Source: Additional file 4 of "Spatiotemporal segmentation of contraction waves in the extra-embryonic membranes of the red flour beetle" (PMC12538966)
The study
The authors film living embryos of the red flour beetle Tribolium castaneum by light-sheet microscopy and develop software to measure and segment tissue movements in the extra-embryonic membranes (serosa and amnion) late in embryonic development.

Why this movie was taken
It applies the software to the whole egg surface at once. The embryo is apparently the untreated nuclear-label one (DS0001: mRuby2-tagged nanobodies against histones H2A/H2B; four views fused). Nuclei are dark on a light background. Each frame is a maximum projection of a thin surface shell unrolled onto a flat 360° cylinder map: ventral in the middle, dorsal towards the left and right edges, which join up; posterior is apparently at the bottom (inferred). Shapes are stretched near top and bottom. Signal is mainly from the membranes. Black arrows are apparently displacement between consecutive frames, from particle image velocimetry. Red and blue shading mark areas the software assigns to ventral and dorsal phases of movement. 100 frames, 3 min apart, about 5 h; no clock or scale bar.

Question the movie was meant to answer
Where and when does the surface tissue move, in which directions, and how do the two lateral sides compare?

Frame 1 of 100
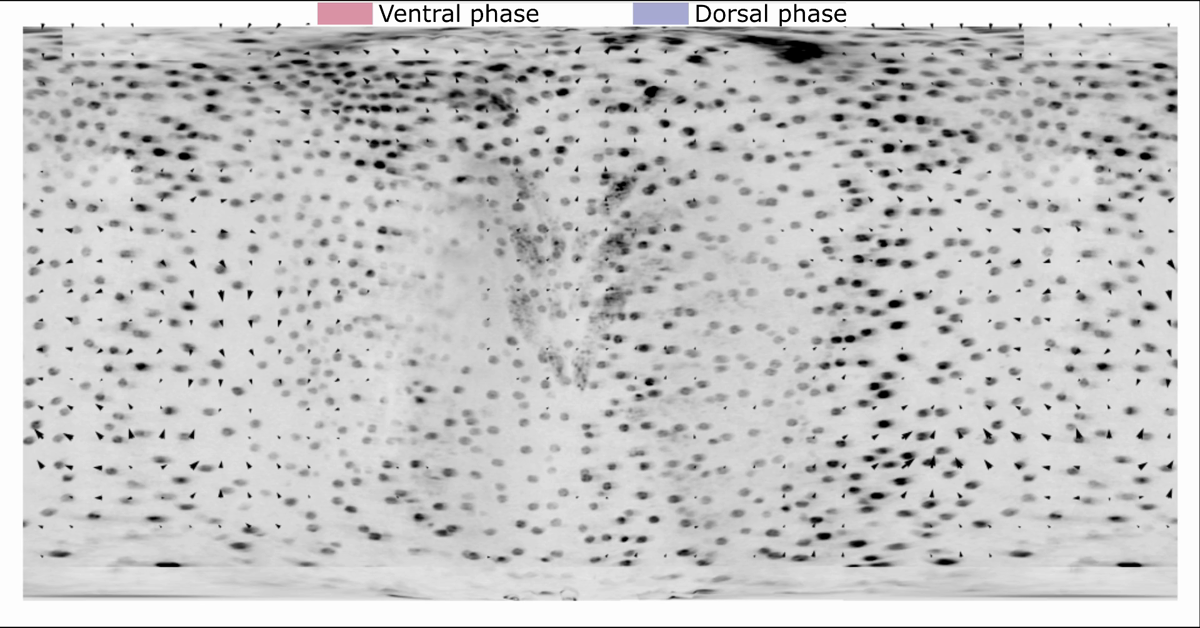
The serosa, the outer extra-embryonic epithelium, still appears to wrap the whole egg as a continuous sheet. Its nuclei, marked by histone-binding nanobodies, are scattered across ventral, lateral and dorsal surfaces with no obvious tear. Beneath it, the amnion covers the embryo's ventral side.

From other work on Tribolium, the two membranes lie apposed late in development, rupture near the embryo's head (PMC4786423), and are pulled back over it. Serosal contraction draws the tissue dorsally into a folded disk, which later degenerates and sinks into the yolk while the embryo's flanks close the back (PMC3828757). This movie asks when and where that movement starts, and whether left and right flanks keep pace.

At present the system looks mechanically quiet. Displacement arrows are short and poorly aligned, and no area is assigned to either phase. Nuclei are widely spaced over much of the trunk and more crowded toward the anterior, so the sheet is not uniformly packed. The small, dense nuclei forming a ventral V are the embryo's folded legs, lying close under the membranes, as ventral views of the same embryo show. The map covers more than a full turn, so a strip of dorsal nuclei roughly 70° wide appears at both edges and should not be counted twice when comparing sides.

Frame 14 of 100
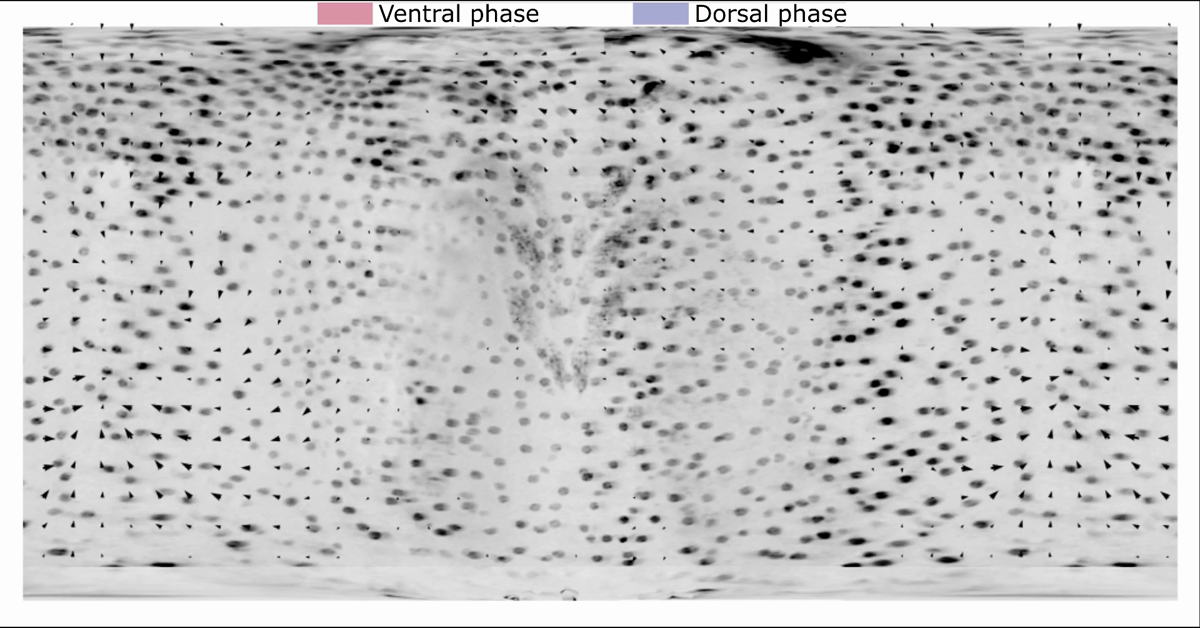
The serosa remains intact and shows no withdrawal over this first half hour or so (the opening three frames repeat one image), but its dorsal and dorsolateral parts shift back and forth. Local displacement there runs toward the posterior, then the anterior, and is now largely directed in toward the posterior dorsal surface from both flanks. Because the direction keeps reversing, this convergence cannot yet be read as the start of sustained dorsal contraction, and neither phase has been assigned.

The ventral membranes barely move, and the embryonic V beneath keeps its shape, so the tissue there is probably held more firmly. Dorsally, the serosa lies over yolk, whose shifting or contraction could carry the sheet to and fro; pulses of actomyosin tension in the serosa itself are an alternative, and nuclei alone cannot separate them.

One small change does seem to persist: the crowded anterior-dorsal serosal nuclei extend slightly farther posteriorly, suggesting slow local drift beneath the reversals.

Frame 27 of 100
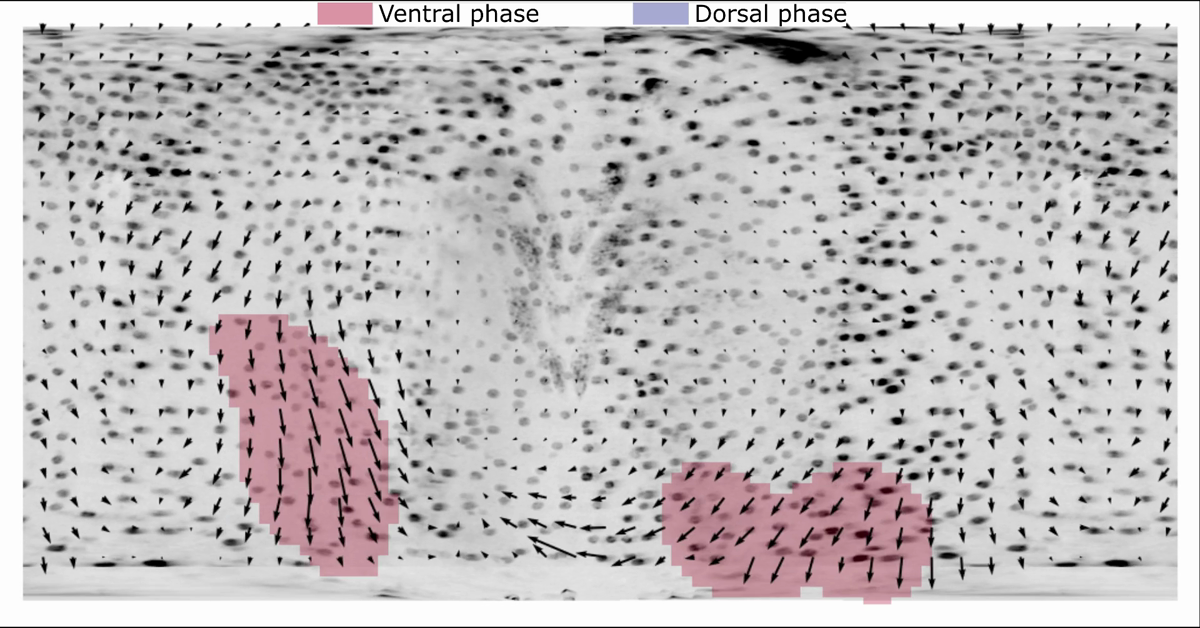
The serosa has switched from local back-and-forth shifting to a coordinated flow: on both flanks, posterior tissue now moves toward the posterior pole and converges on the ventral side. The reversals continued until about six minutes ago, so the onset was abrupt, and the software assigns its first ventral-phase areas here.

The flanks are unequal. One flows faster and its moving patch reaches mid-trunk, whereas the other's is confined near the posterior pole. Posterior-ventral tissue also slides sideways across the midline, although map stretching exaggerates that motion. The tissue around the embryonic V stays nearly still, which argues against a simple shift of the whole egg.

I see no membrane opening, so this is probably tension redistributing in a still-continuous sheet, perhaps through posterior contraction or a release elsewhere. Movement of yolk or embryo beneath could also drag it, and a single strong pulse is not excluded.

The slow posterior drift I suggested anterior-dorsally has not progressed, and was probably part of the oscillation.

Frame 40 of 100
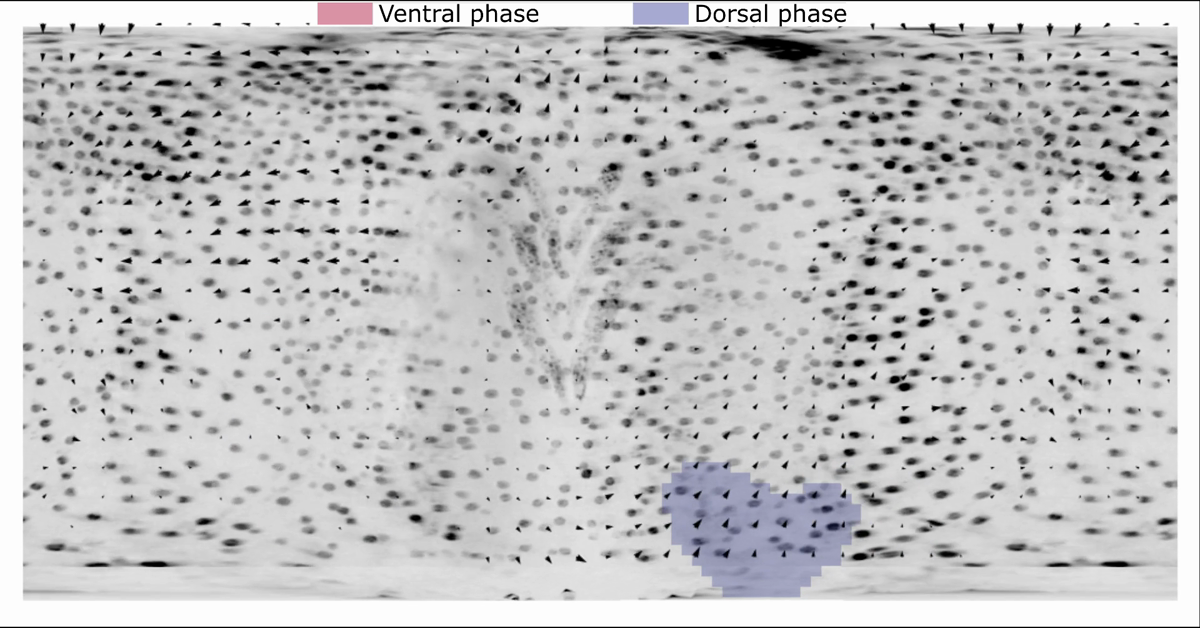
The posterior serosal flow reversed instead of carrying on to withdrawal. Both flanks kept moving toward the posterior pole for roughly six minutes, and within another six the same tissue was moving back anteriorly and partly dorsally, so the software relabels it as dorsal phase. That label gives a direction here and does not show membrane retraction: the sheet has no visible opening, and the nuclei return close to their earlier spacing.

The flanks now look less unequal than at the start. The right flank, whose patch reaches mid-trunk, surged first, but within three minutes the left flank caught up to about the same speed, so their difference was mainly a short delay. They reverse nearly together and settle differently: the right is finished within about 15 minutes of the turn, while the left still creeps anteriorly near the posterior pole, in a shrinking patch. Tissue around the embryonic V again barely moves.

This supports the pulse I left open earlier, not a lasting switch to flow. A stretched, still-sealed serosa recoiling elastically would explain the quick return and slow tail. Yolk or embryo contraction followed by relaxation fits equally well; nuclei alone cannot distinguish them.

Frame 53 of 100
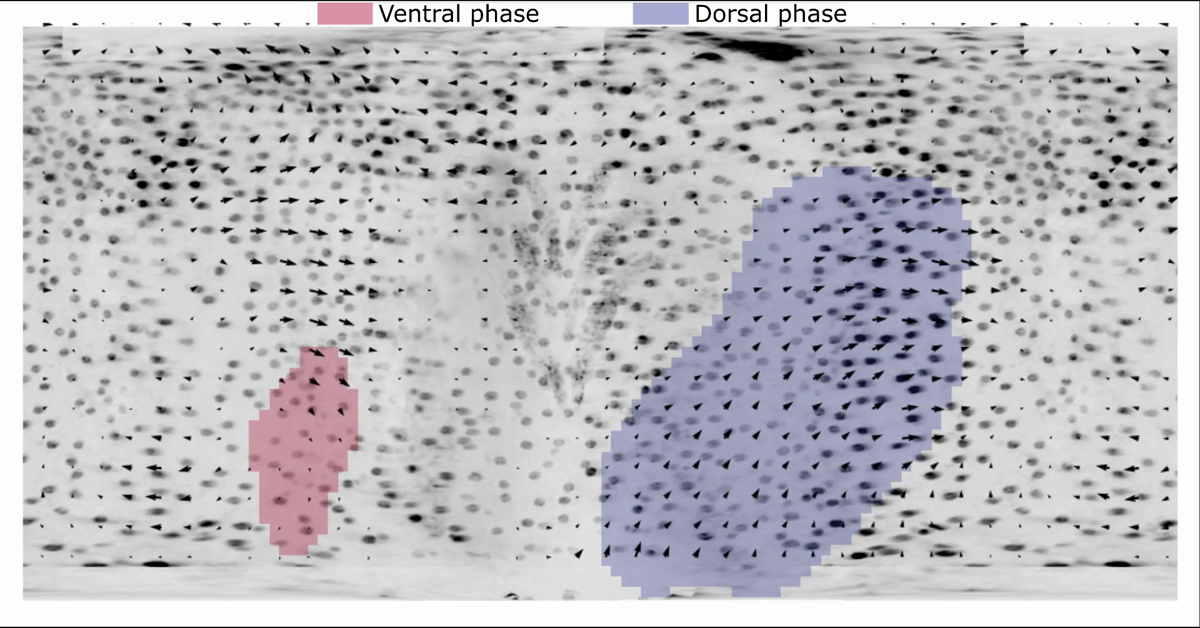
The serosa repeats its cycle over a larger area, about 50 minutes after the first began, so these are recurrent pulses and not yet withdrawal. Anterior dorsolateral tissue turned posteriorly first; within six minutes both flanks were flowing ventrally and toward the posterior pole. The right flank again led by about three to six minutes, but the left now moves farther and faster: its patch, confined near the posterior pole last time, reaches the anterior trunk and is about three times as large as the right one. On the left the return began posteriorly while tissue farther anterior still moved ventrally, then swept the whole flank within three minutes and slowed.

That staggered turn is harder to explain by uniform elastic recoil, which I favoured earlier. A contraction travelling through serosa or yolk, with recoil behind it, is a better guess.

The flanks are now out of step: the left still creeps dorsally while the right has turned weakly ventral, so both slide the same way around the egg. Still tissue around the embryonic V argues against whole-egg rotation. Nuclei end near their starting positions and no opening appears, so the membranes are probably still sealed.

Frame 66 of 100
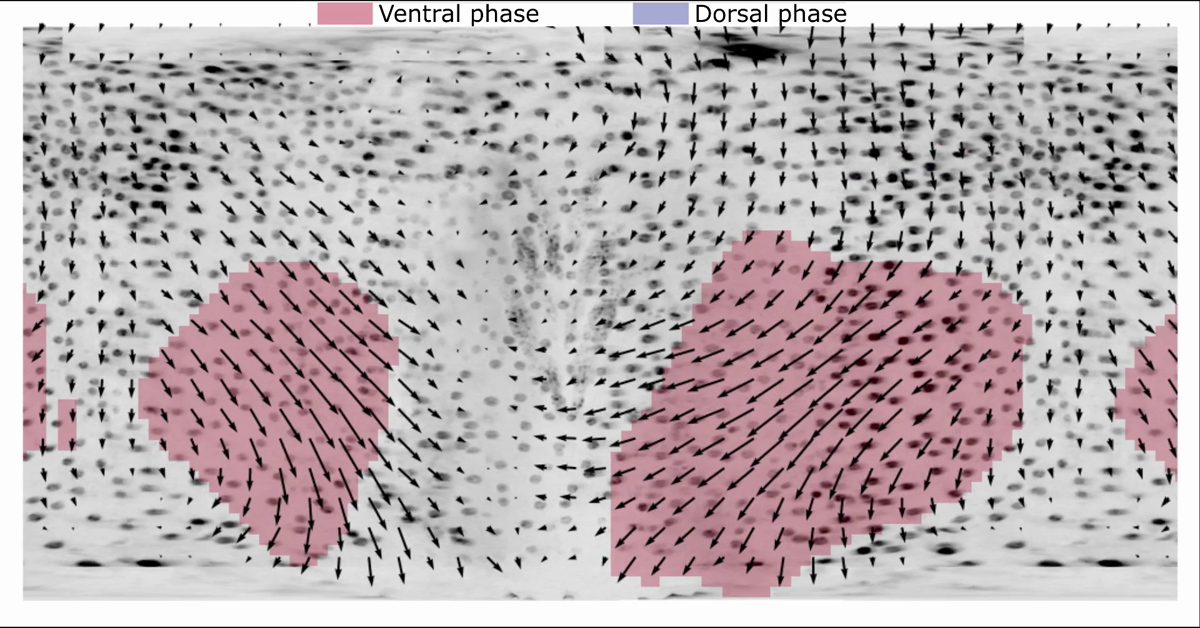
The serosa completes another pulse and is now in a stronger one, with no visible opening, so the membranes still appear sealed. These two surges began roughly 30 minutes apart, closer together than the first two. Both flanks take part at similar speed at this moment, although the left flank's moving area is still about twice the right's. Flank tissue streams posteriorly and ventrally, while anterior and dorsal serosa also moves posteriorly.

In each pulse the right flank led, as it had before. In the first it was already drifting ventrally, surged within six minutes, then turned back while the left still flowed ventrally. Tissue between them therefore slid across the dorsal surface toward the left flank before both sides returned dorsally. A lag that keeps the same sign from pulse to pulse supports contraction or tension spreading around the egg from one side, although coupled yolk movement could do the same.

Tissue around the embryonic V again hardly moves, probably because it is anchored ventrally. Increasing recruitment may mean tension is building before rupture, but nuclei alone cannot show that, and a return stroke is still possible.

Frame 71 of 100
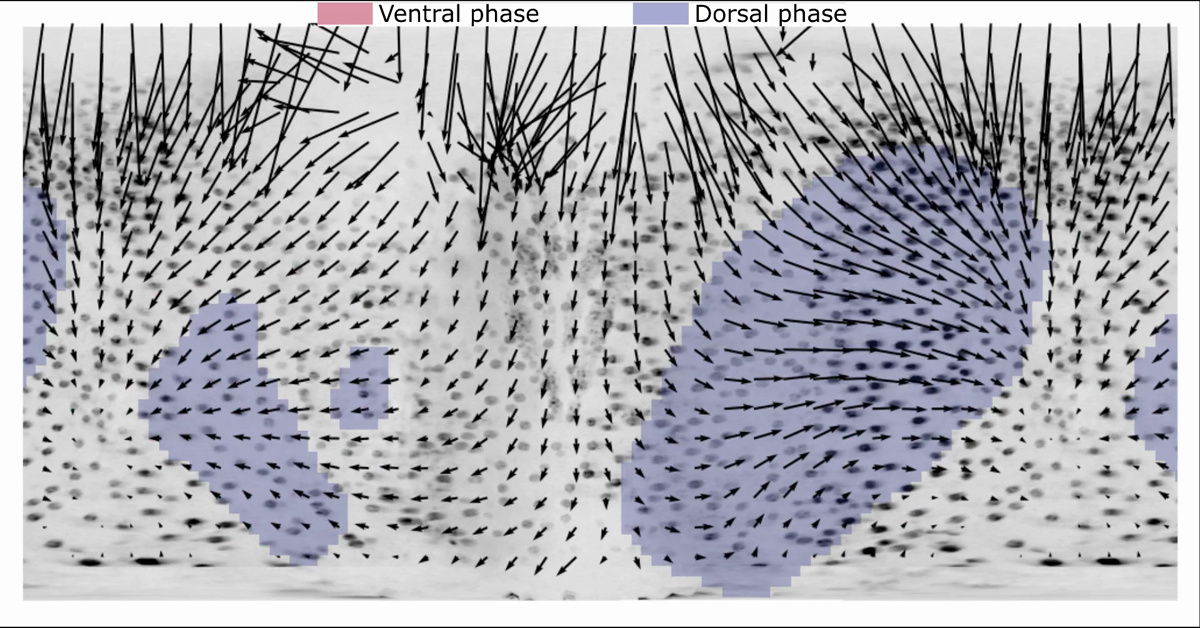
The serosa has probably ruptured, and the first sign of it comes at the anterior end. Nuclei begin to drop out of the anterior-ventral surface while serosal nuclei pack more tightly behind, which suits the anterior-ventral site where these membranes are known to open first (PMC4786423). The tear itself is not visible. Thinning in this shell could also mean that the surface there has pulled inward with the membranes still over it. The long anterior arrows appear about six minutes before the nuclei visibly leave, so they give the direction of the change, not its exact time or speed.

The surge first reversed as before. The right flank turned dorsal first and the left followed about three minutes later, posterior part before anterior. Strong anterior retraction then appeared on both sides within about three minutes. The right flank is now slowing, while the left converges strongly on the dorsal surface.

Larger nuclei over the embryonic V now slide posteriorly while the V stays in place, so the membranes are moving over the embryo. Posterior tissue barely moves, as expected if the sheet opened anteriorly. Released tension may be letting serosal contraction win, but whether this movement will be recovered, and whether the pulse triggered the rupture, remain open.

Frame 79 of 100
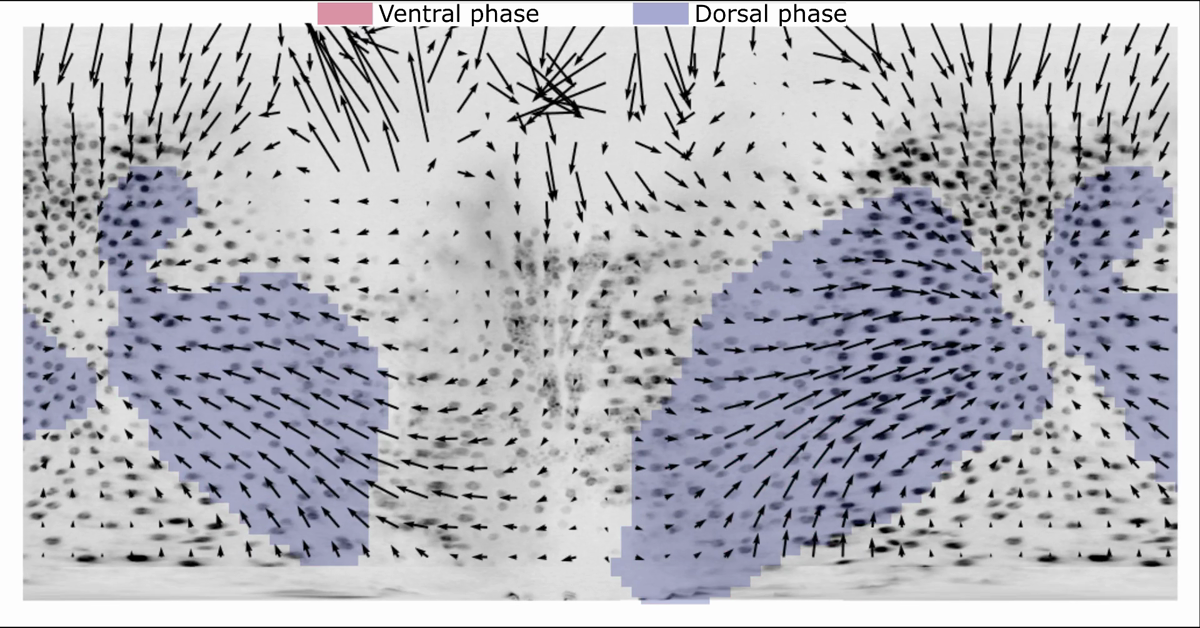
The membranes keep pulling on the embryo, but in steps: the ventral-dorsal pulse survives the probable rupture and now rides on the retraction. Side and dorsal views of the same embryo show what the nuclei-poor cap means. The whole anterior end, head with membrane nuclei still over it, has been drawn back about 30 µm from the egg's tip and narrowed, so it has left the mapped shell. The apparent edge near the front of the embryonic V is therefore largely where the surface dips inward, not a free serosal edge. The mouthparts shift back about 20 µm and the legs only about 5, so the embryo is being squeezed lengthwise.

Retraction slowed within about nine minutes, then sped up as both flanks surged posteriorly and ventrally. The right flank again led, turning ventral while the left still drifted dorsally, then returning dorsally about three minutes before it, and longer before the left's anterior part. Both flanks now flow dorsally, the left over about twice the area, while serosal nuclei crowd anterior-dorsally.

The flanks still reverse, while the anterior end does not recover between strokes. Probably the pulse needs no fully sealed sheet, and each stroke ratchets the retraction forward, though rhythmic yolk or embryo movement could also contribute.

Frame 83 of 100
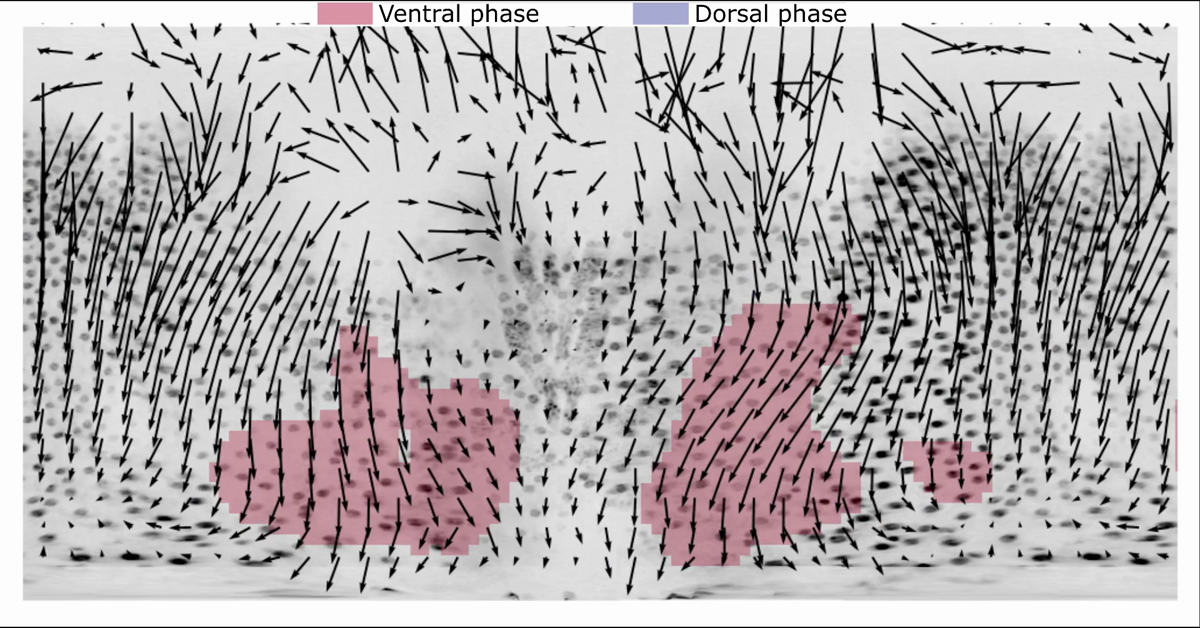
The withdrawing serosa has begun another posterior stroke, this time across nearly its whole dorsal and lateral surface. The right flank again led: its dorsal flow faded within about three minutes and turned ventral and posterior by six, while the left still moved dorsally and reversed some three minutes later, its anterior-dorsal part last. Both flanks then accelerated together.

The fastest tissue is the crowded anterior and dorsal serosa, which streams along the egg axis, so the ventral-phase label misses most of the stroke. The embryonic legs shift back by only a few micrometres and the posterior-dorsal pole moves little, suggesting that the sheet slides over the embryo and compresses toward its still-attached posterior part. The dorsal convergence I described last time was therefore one phase of the cycle, not a settled direction.

Side views show the head still tucked under membrane nuclei, its end drawn only a little farther inward during this interval. The stroke is therefore loading a cap that has not yet slipped off the head. Recurrent contraction of a partly opened sheet fits this, though a yolk surge could contribute. Whether the stroke yields lasting withdrawal is unresolved.

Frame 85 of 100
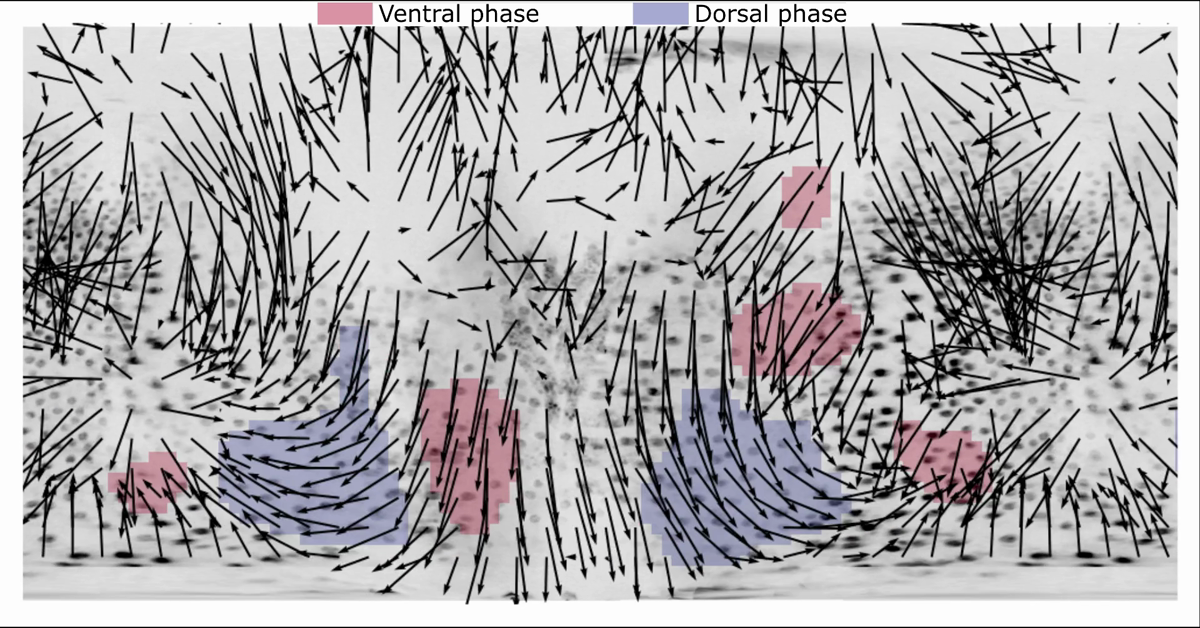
The contracting serosa is on the verge of slipping off the head. Its crowded anterior-dorsal front has edged posteriorly in six minutes, while side views show membrane still over most of the head, whose end is held about 35 µm back from the egg's tip. The stroke I left unresolved therefore brings some gain, but no collapse of the sheet yet.

The arrows change sharply within three minutes. They converge on a dorsal focus from the anterior side, and posterior-dorsal tissue, nearly still before, turns anterior and then speeds up, so it may not be the fixed anchor I proposed. Because such arrows have run ahead of the nuclei before, they probably announce the coming withdrawal better than they measure it now. Ventral membrane streams toward the posterior pole while both posterior flanks curve dorsally about three minutes later, as if the sheet were starting to be drawn off the embryo's belly and around the pole. The left flank's anterior part keeps its ventral drift.

Actomyosin contraction centred dorsally would probably produce this, though yolk displacement could help. Crossing or radiating arrows overstate precision around nuclei-poor patches, and the paired foci are probably one site mapped twice. The V is less distinct here, but in ventral views the legs hold still.

